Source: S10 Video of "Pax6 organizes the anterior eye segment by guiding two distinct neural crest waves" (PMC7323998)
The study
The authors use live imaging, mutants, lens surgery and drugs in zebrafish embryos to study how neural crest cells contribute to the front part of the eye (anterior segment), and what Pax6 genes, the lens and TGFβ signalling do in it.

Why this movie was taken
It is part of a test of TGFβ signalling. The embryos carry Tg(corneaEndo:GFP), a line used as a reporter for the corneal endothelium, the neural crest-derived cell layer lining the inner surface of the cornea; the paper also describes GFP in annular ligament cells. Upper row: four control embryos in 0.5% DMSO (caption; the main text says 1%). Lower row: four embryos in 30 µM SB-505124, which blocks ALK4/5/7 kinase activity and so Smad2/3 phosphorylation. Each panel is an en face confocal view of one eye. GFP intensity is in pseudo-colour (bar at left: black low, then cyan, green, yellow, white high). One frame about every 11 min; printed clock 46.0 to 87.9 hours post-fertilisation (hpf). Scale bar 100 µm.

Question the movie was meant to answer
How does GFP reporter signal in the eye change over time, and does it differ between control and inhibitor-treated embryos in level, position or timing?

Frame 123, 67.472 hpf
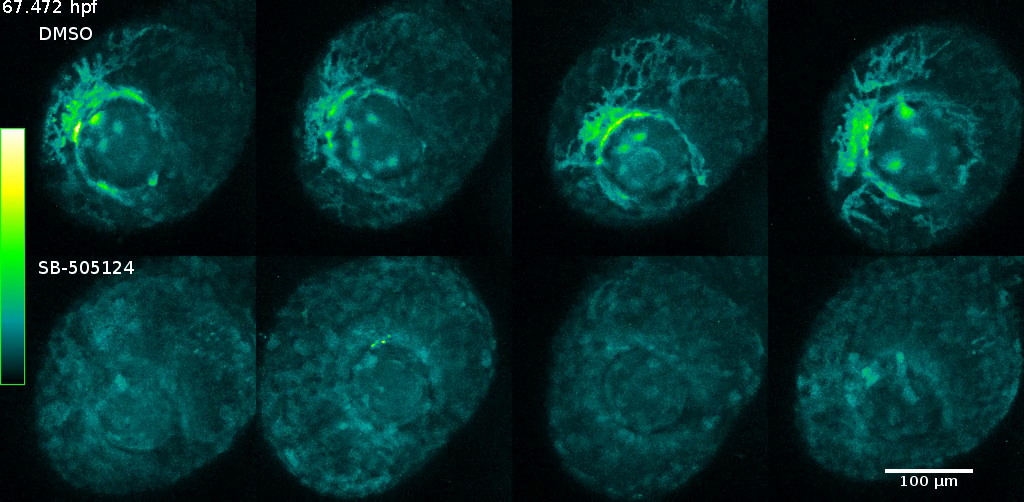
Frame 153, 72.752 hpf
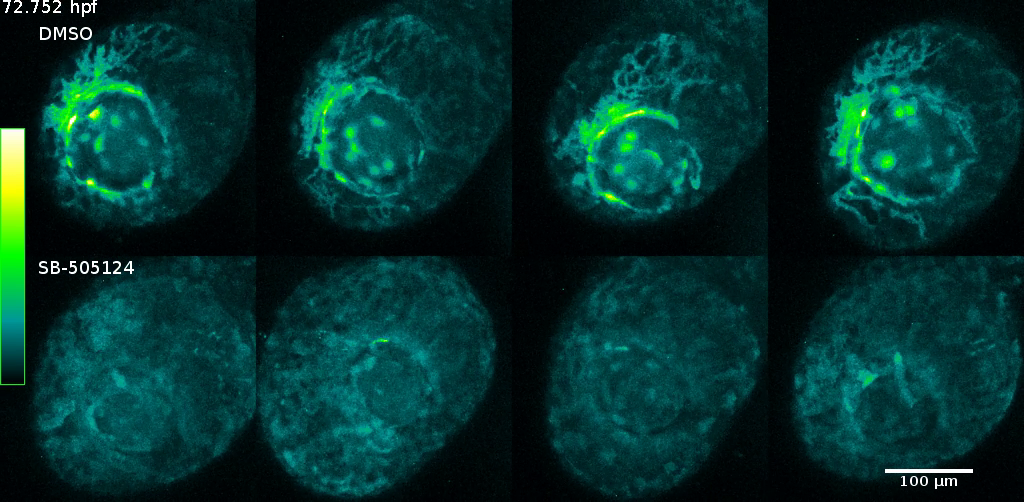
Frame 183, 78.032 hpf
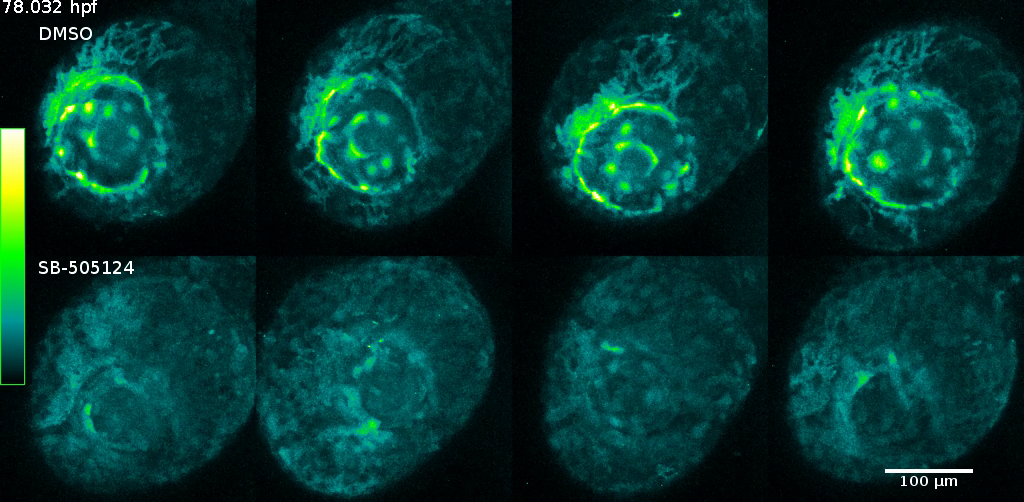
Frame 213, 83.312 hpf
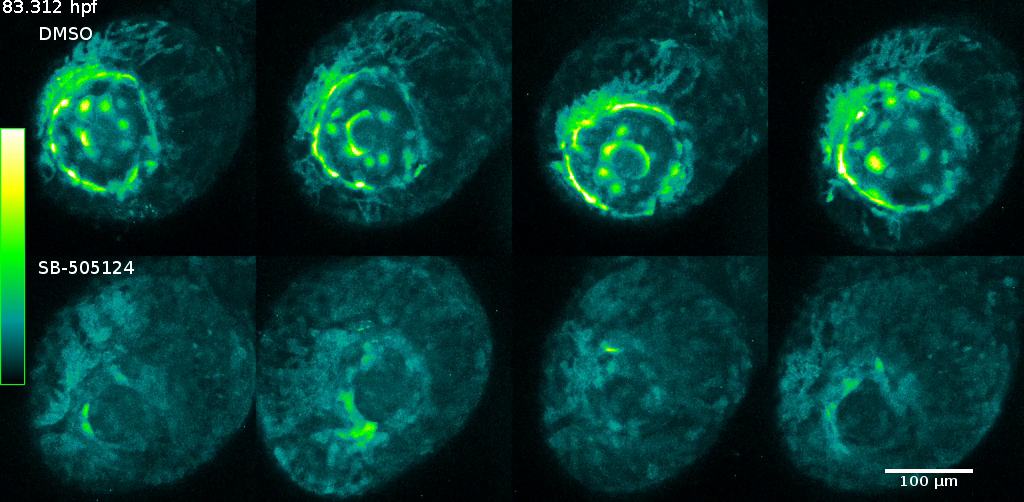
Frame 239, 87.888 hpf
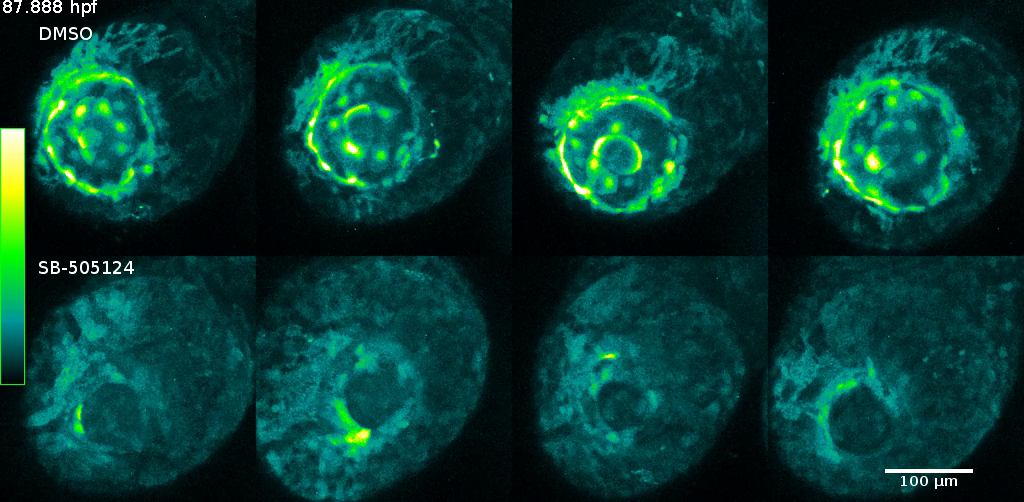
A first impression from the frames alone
Inhibition may limit how many cells switch on more than how bright a switched-on cell can become. In the second treated eye, a patch on the lens margin appears at about 75 hpf and reaches the upper display range by 85-88 hpf, as bright as control rim cells, while most of its rim and all of its lens surface stay near background. The first eye's crescent and the third eye's streak are also confined and sharply brighter than their surroundings. A uniform reduction in expression would predict a dim but complete pattern. Inference: residual signalling may be read near a threshold, or only a few crest cells reached a permissive place. Incomplete drug penetration, or few cells arriving, would give the same picture.

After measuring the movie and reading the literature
Drug-treated eyes light up late and weakly
With TGFβ signalling blocked, a zebrafish corneal reporter still comes on late around the lens margin; one treated eye of four has a patch as bright as controls and three stay at under half that, so the movie cannot say whether the drug limits how many cells light up or how brightly.

In zebrafish the inner cornea is built from neural crest cells. This movie asks whether they turn on a corneal reporter when the TGFβ-family receptors ALK4/5/7 are blocked. The first reader proposed that the drug limits how many cells switch on more than how bright each becomes. The tests that would decide this (single-cell intensities, a crest counter-label, pSmad2/3, doses) cannot be run here. Mechanism is untested.

What is seen: in one treated eye of four, the second, a patch at the nasal-ventral lens margin rises steadily from about 67 to 88 hpf and ends near control rim brightness (198 against 218-219). The other three reach only about 36-49% of control peaks above background. In the second eye the rest of the rim is dim, not off: all 72 sectors exceed temporal retina. The lens surface is at or near background in all four.

I compared each treated eye at its last frame with two nulls of equal total signal: a control uniformly dimmed, and a younger control. The result is split. The fourth eye fits both, and so does the third once a bright streak outside its rim is masked. The second is clearly more focal at every cut; the first is modestly more focal at three of four cuts. If the streak counts, three of four exceed the nulls. Rim maximum-to-mean ratios agree: 5.8 and 4.2 for eyes one and two, 2.7 and 2.6 for three and four, 2.6-3.2 in young controls. So two of four eyes lean towards the first reader's pattern, and two do not.

Confinement to the nasal rim is also how this tissue normally starts. Controls held the treated eyes' final total signal 17-26 h earlier, and patches brighten over hours. My preferred reading, at about even odds, is a late and weakened normal programme under incomplete or waning inhibition. It is not a pure delay: lens openings are small and lens-surface cells missing. Absent crest cells, anatomy, cell pile-up or uneven drug could each explain the second eye. In S8, Pax6-deficient eyes show bright confined rim signal without the inhibitor.

The paper says expression was 'abolished' and Figure 10P shows a dark eye labelled to 72 hpf. The rebuttal's 'strongly' reduced and 'essentially abolished' fit the late movie better. Published work makes a delayed, partial response ordinary: reduced Nodal dose delays fate in zebrafish, and Smad2 targets may be graded or thresholded. What remains is late residual signal in four treated eyes, and one unexplained bright patch in one.

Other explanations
1) Recruitment/threshold limit (first reader): about 20%. For: 2 of 4 rims (T1, T2) are unusually focal, and T2 reaches near-control brightness. Against: 3 of 4 peaks are under half of control; all 72 T2 rim sectors are lit; rises are gradual. Cells are not resolved.
2) Few competent crest cells in place, or altered anatomy/survival: about 20%. For: fitted lens-margin radius 30-38 px against 55-60 px (by eye); lens-surface cells missing. In S8, without inhibitor, Pax6-deficient eyes also show bright confined rim signal (one eye per genotype shown; top-300 208 and 193 against WT 168; lit area 23795 and 11625 against 31944). Against: the rebuttal reports no detected inhibitor effect on migration, no count given.
3) Pile-up of cells at a constricted margin making T2 look bright: about 5%, not testable in a projected 8-bit movie.
4) Uneven drug penetration: about 5%, not testable. SB-505124 worked at 50 µM without perforation in blastulae (PMC1851950), a different stage.
5) Display artefact: unlikely; end backgrounds are 22-28 (treated) and 23-27 (control), and the patch grows continuously.

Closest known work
Nearest opened: PMC7323998 (source) - same movie, reported as abolished/essentially abolished. Left as new: only the residual late signal in 4 of 4 eyes and the one bright T2 patch.
PMC1851950 (passages opened): zebrafish; SB-505124 at 30-50 µM phenocopies Nodal loss; reduced Nodal dose (squint mutants) delays specification. Same 'less signal, later onset'; differs in tissue, stage and ligand.
PMC1414066 (passages opened): mouse crest lacking Tgfbr2 arrives but forms no corneal endothelium. Same requirement; genetic and endpoint.
PMC3121749 (passages opened): in ES cells some Smad2 targets are graded, others thresholded.
PMC7785809 (passages opened): review; no residual reporter in passages read.
PMC2627943: not opened, title and abstract opening only; graded Smad2/3 read-out in ES cells.

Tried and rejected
Discarded: C1 kinetic window (colour bar inside); T4 background strip in a check (scale bar inside; redone). Raw rim maxima in a check are biased by taking a maximum over radius, so same-length background strips were used. My first statement that a dimmed control reproduces T1 was too strong: T1 lies slightly above those nulls at three of four cuts. T3's excess over the nulls vanishes when its off-rim streak is masked; whether that streak is a reporter cell or a fleck is unknown. Per-cell segmentation was not attempted (about 1.1 µm pixels, projection, touching cells). Lens circles were fitted by eye. S8 was used for pattern only, uncalibrated.

